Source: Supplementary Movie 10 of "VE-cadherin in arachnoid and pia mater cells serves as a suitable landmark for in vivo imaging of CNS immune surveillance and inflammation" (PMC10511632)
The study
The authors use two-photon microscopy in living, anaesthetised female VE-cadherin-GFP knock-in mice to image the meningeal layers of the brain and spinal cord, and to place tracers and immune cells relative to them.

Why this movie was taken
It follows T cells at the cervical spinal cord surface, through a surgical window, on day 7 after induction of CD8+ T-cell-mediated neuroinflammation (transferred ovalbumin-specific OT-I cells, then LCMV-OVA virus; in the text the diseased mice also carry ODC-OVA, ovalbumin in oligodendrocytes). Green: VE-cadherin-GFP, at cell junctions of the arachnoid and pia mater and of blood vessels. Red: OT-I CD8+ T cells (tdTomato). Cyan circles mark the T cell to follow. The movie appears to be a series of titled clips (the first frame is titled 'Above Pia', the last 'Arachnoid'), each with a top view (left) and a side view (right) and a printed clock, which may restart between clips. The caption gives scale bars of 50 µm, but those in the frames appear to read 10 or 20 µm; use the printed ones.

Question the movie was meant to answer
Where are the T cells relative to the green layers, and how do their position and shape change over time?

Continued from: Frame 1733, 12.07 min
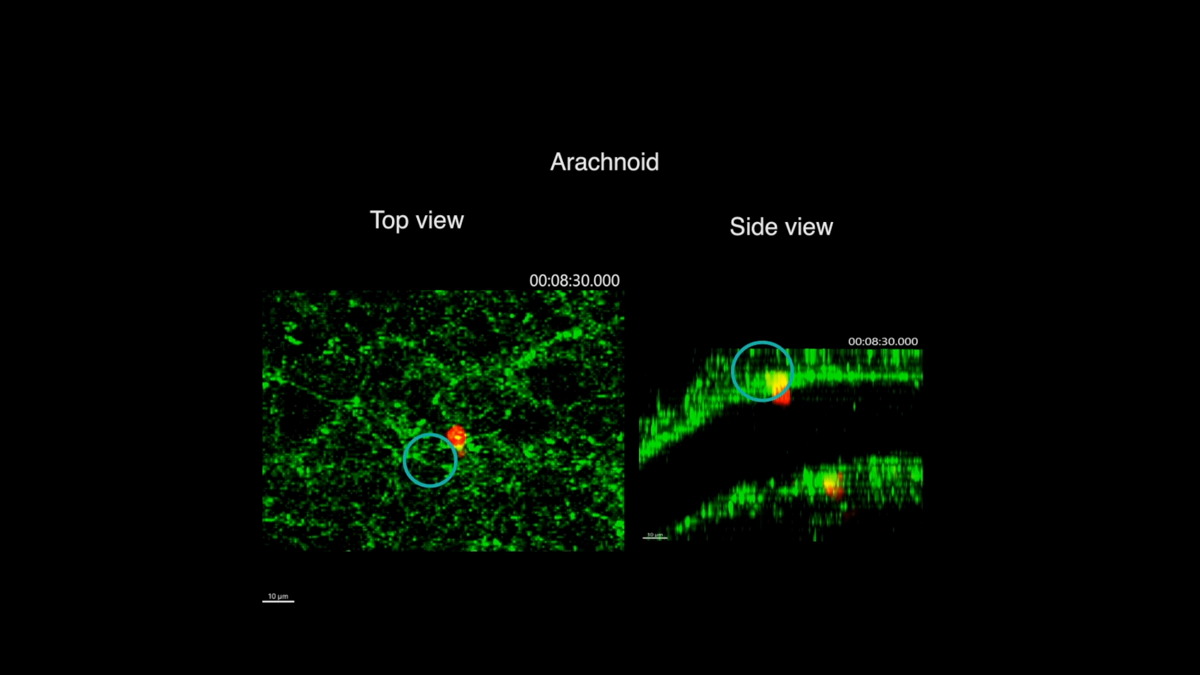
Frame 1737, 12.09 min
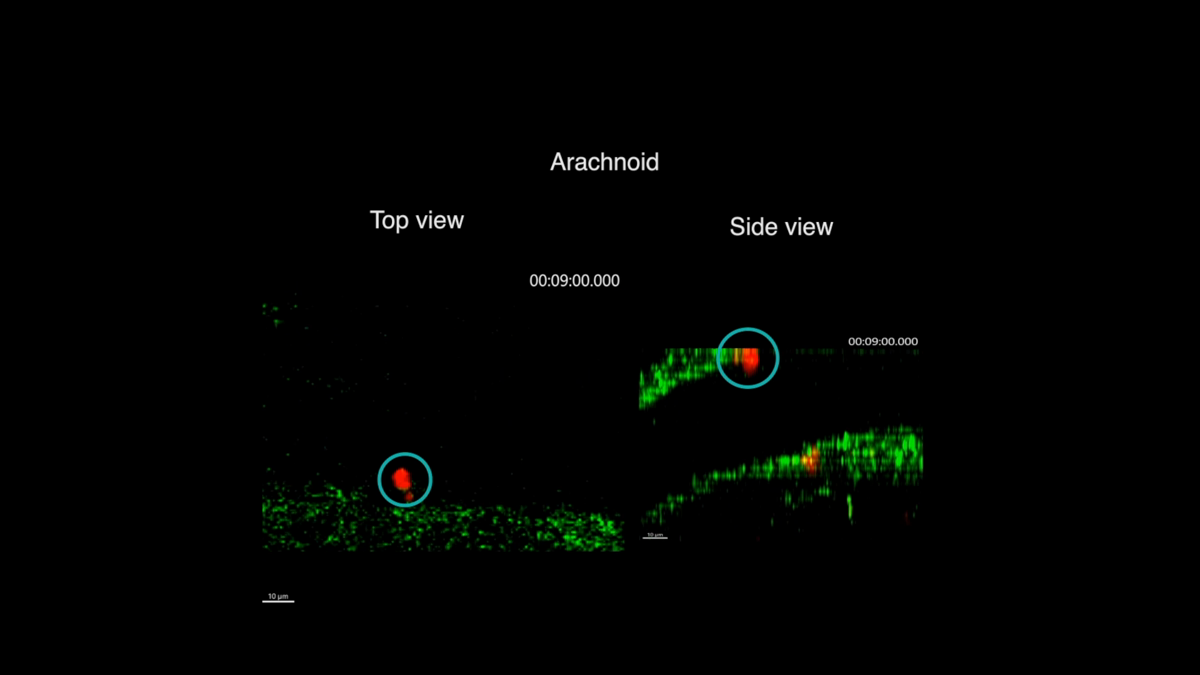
The circled OT-I T cell still appears held at the arachnoid's inner face, and the displacement over these 30 seconds is mostly tissue movement. In side view, the cell and a second T cell in the pia both shift about 10 µm sideways and a similar distance toward the dura, carried with their membranes. T cells crawling independently on two separate sheets would hardly match so closely. The top view gives a larger shift, about 20 µm, but only some 13 µm of it lies along the direction that the side view can show, so the two views roughly agree.

VE-cadherin disappears from most of the top view because much of the arachnoid has risen out of the imaged volume, not because its junctions came apart. The same cut removes the cell's upper part, so its reduced overlap with VE-cadherin does not show detachment. Its lower part still projects into the subarachnoid space. The short tail now looks like a small, nearly separate lobe, probably a trailing attachment, though a shed fragment is possible. No passage through the arachnoid is shown.

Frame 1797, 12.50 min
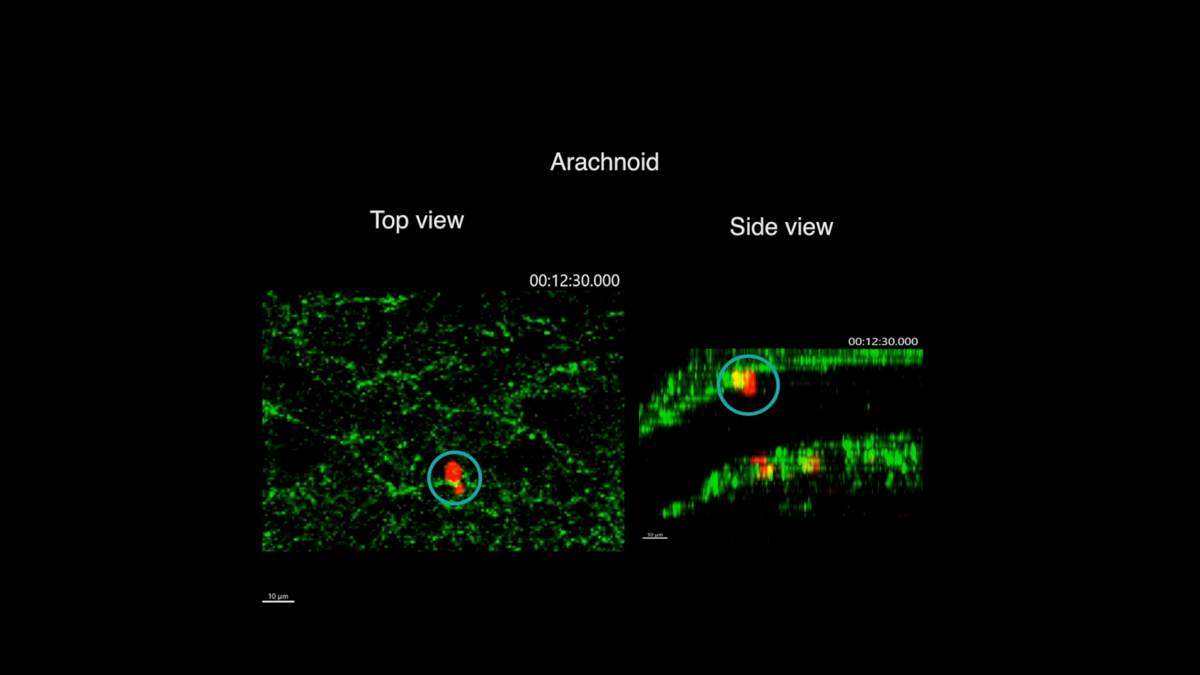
The circled OT-I T cell stays attached to the arachnoid's inner face, with no passage toward the dura. By 12.5 minutes on the printed clock, VE-cadherin signal continues over it while its lower side still faces the subarachnoid space. In side view, the cell and the nearby arachnoid end about 10 µm deeper than at 9 minutes, whereas the pia ends only slightly deeper, so the cell is following the arachnoid. That supports adhesion, although shifting sections limit the comparison.

It nearly leaves the imaged volume at 10 minutes and then jumps away from its circle, but the tissue shifts too, so this cannot be read as crawling. The small lobe again touches the main body, making a shed fragment less likely; a second, smaller cell remains possible.

Two T cells appear beneath the pia from 10.5 to 12 minutes and are gone by 12.5. The pial band also thickens and thins, so a changing section explains this better than crossing.

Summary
In this model, OT-I CD8+ T cells survey the borders of the cervical cord, whose VE-cadherin-GFP junctions outline the arachnoid, pia and vessels. The ovalbumin target lies deeper, in oligodendrocytes. In the above-pia clip (movie time 0.50–2.67 min; printed clock to 29.5 min), most T cells crawled while the junctions stayed put, the fastest at about 15–20 µm/min, and at 29 printed minutes several were swept rapidly above the pia. The below-pia clip (2.97–5.93 min) shows the same recording over an overlapping field. Its two circles follow different cells: one seen from above crawls at 3 and then 6 µm/min close to the junctional layer, while one seen from the side travels at about 7–9 µm/min, up to about 10–15 µm beneath it. In the paracellular clip (6.23–7.15 min), an elongated cell slid back and forth along a pial border at about 3–4 µm/min. In the transcellular clip (7.42–10.49 min), a cell away from clear borders paused for about 20 printed minutes, then crawled off along the layer. In the arachnoid clip (12.01–12.50 min), a T cell stayed on the membrane's inner face, mostly carried by tissue movement. The clips mark different cells, so they do not form one cell's journey.

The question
The movie answers this partly. Position is clear at the extremes: T cells project above the pia (0.50 min), lie about 10–15 µm beneath it (2.97 min), and sit at the arachnoid's inner face, facing the subarachnoid space (12.01–12.50 min). Changes in shape and travel are also clear at and around the pia, including compact, elongated and lobed forms (2.05–5.93 and 8.94–10.49 min). "Paracellular" (6.23 min) and "transcellular" (8.94 min) are supported as positions in the layer, at a border or away from one. Neither circled cell shows a waist or a resolved change of side, so crossing is not demonstrated. Columns of signal that seem to span the pia (4.49 and 8.94 min) are best explained as two cells stacked on different levels. Axial blur, drift and circles that mark different cells in the two views limit finer depth claims.

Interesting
First, pial borders may guide T cells. The paracellular cell reversed while staying elongated along a patchy VE-cadherin line (6.23–7.15 min). Confidence is low to moderate, from one cell. Comparing many tracks with randomly placed borders, using a second junction or membrane marker, would test guidance and show whether the gap is real.

Second, pausing may be reversible and local: the transcellular cell kept changing shape for about 20 printed minutes, then left, while neighbours moved (7.42–10.49 min). The pause is fairly certain; its cause is not. Calcium imaging in OT-I cells, hosts lacking ODC-OVA, and integrin or MHC-I blockade could separate antigen from adhesion.

Third, T cells changed position inside or along vessel-like VE-cadherin structures, including an arch seen from the side (8.94–10.49 min). They could be intraluminal crawlers or perivascular cells supplying the sub-pial space. I am moderately sure of the vessel association, but not of the side. An intravascular dextran with a basement-membrane label would resolve it.

Fourth, T cells above the pia sometimes moved within a single depth scan, leaving beads or flat streaks while the junctions held still (about 2.62 and 9.97–10.14 min). I am fairly sure of the rapid movement, less of its cause. Single-plane imaging at several frames per second with a tracer in the cerebrospinal fluid would show whether flow carries detached cells.

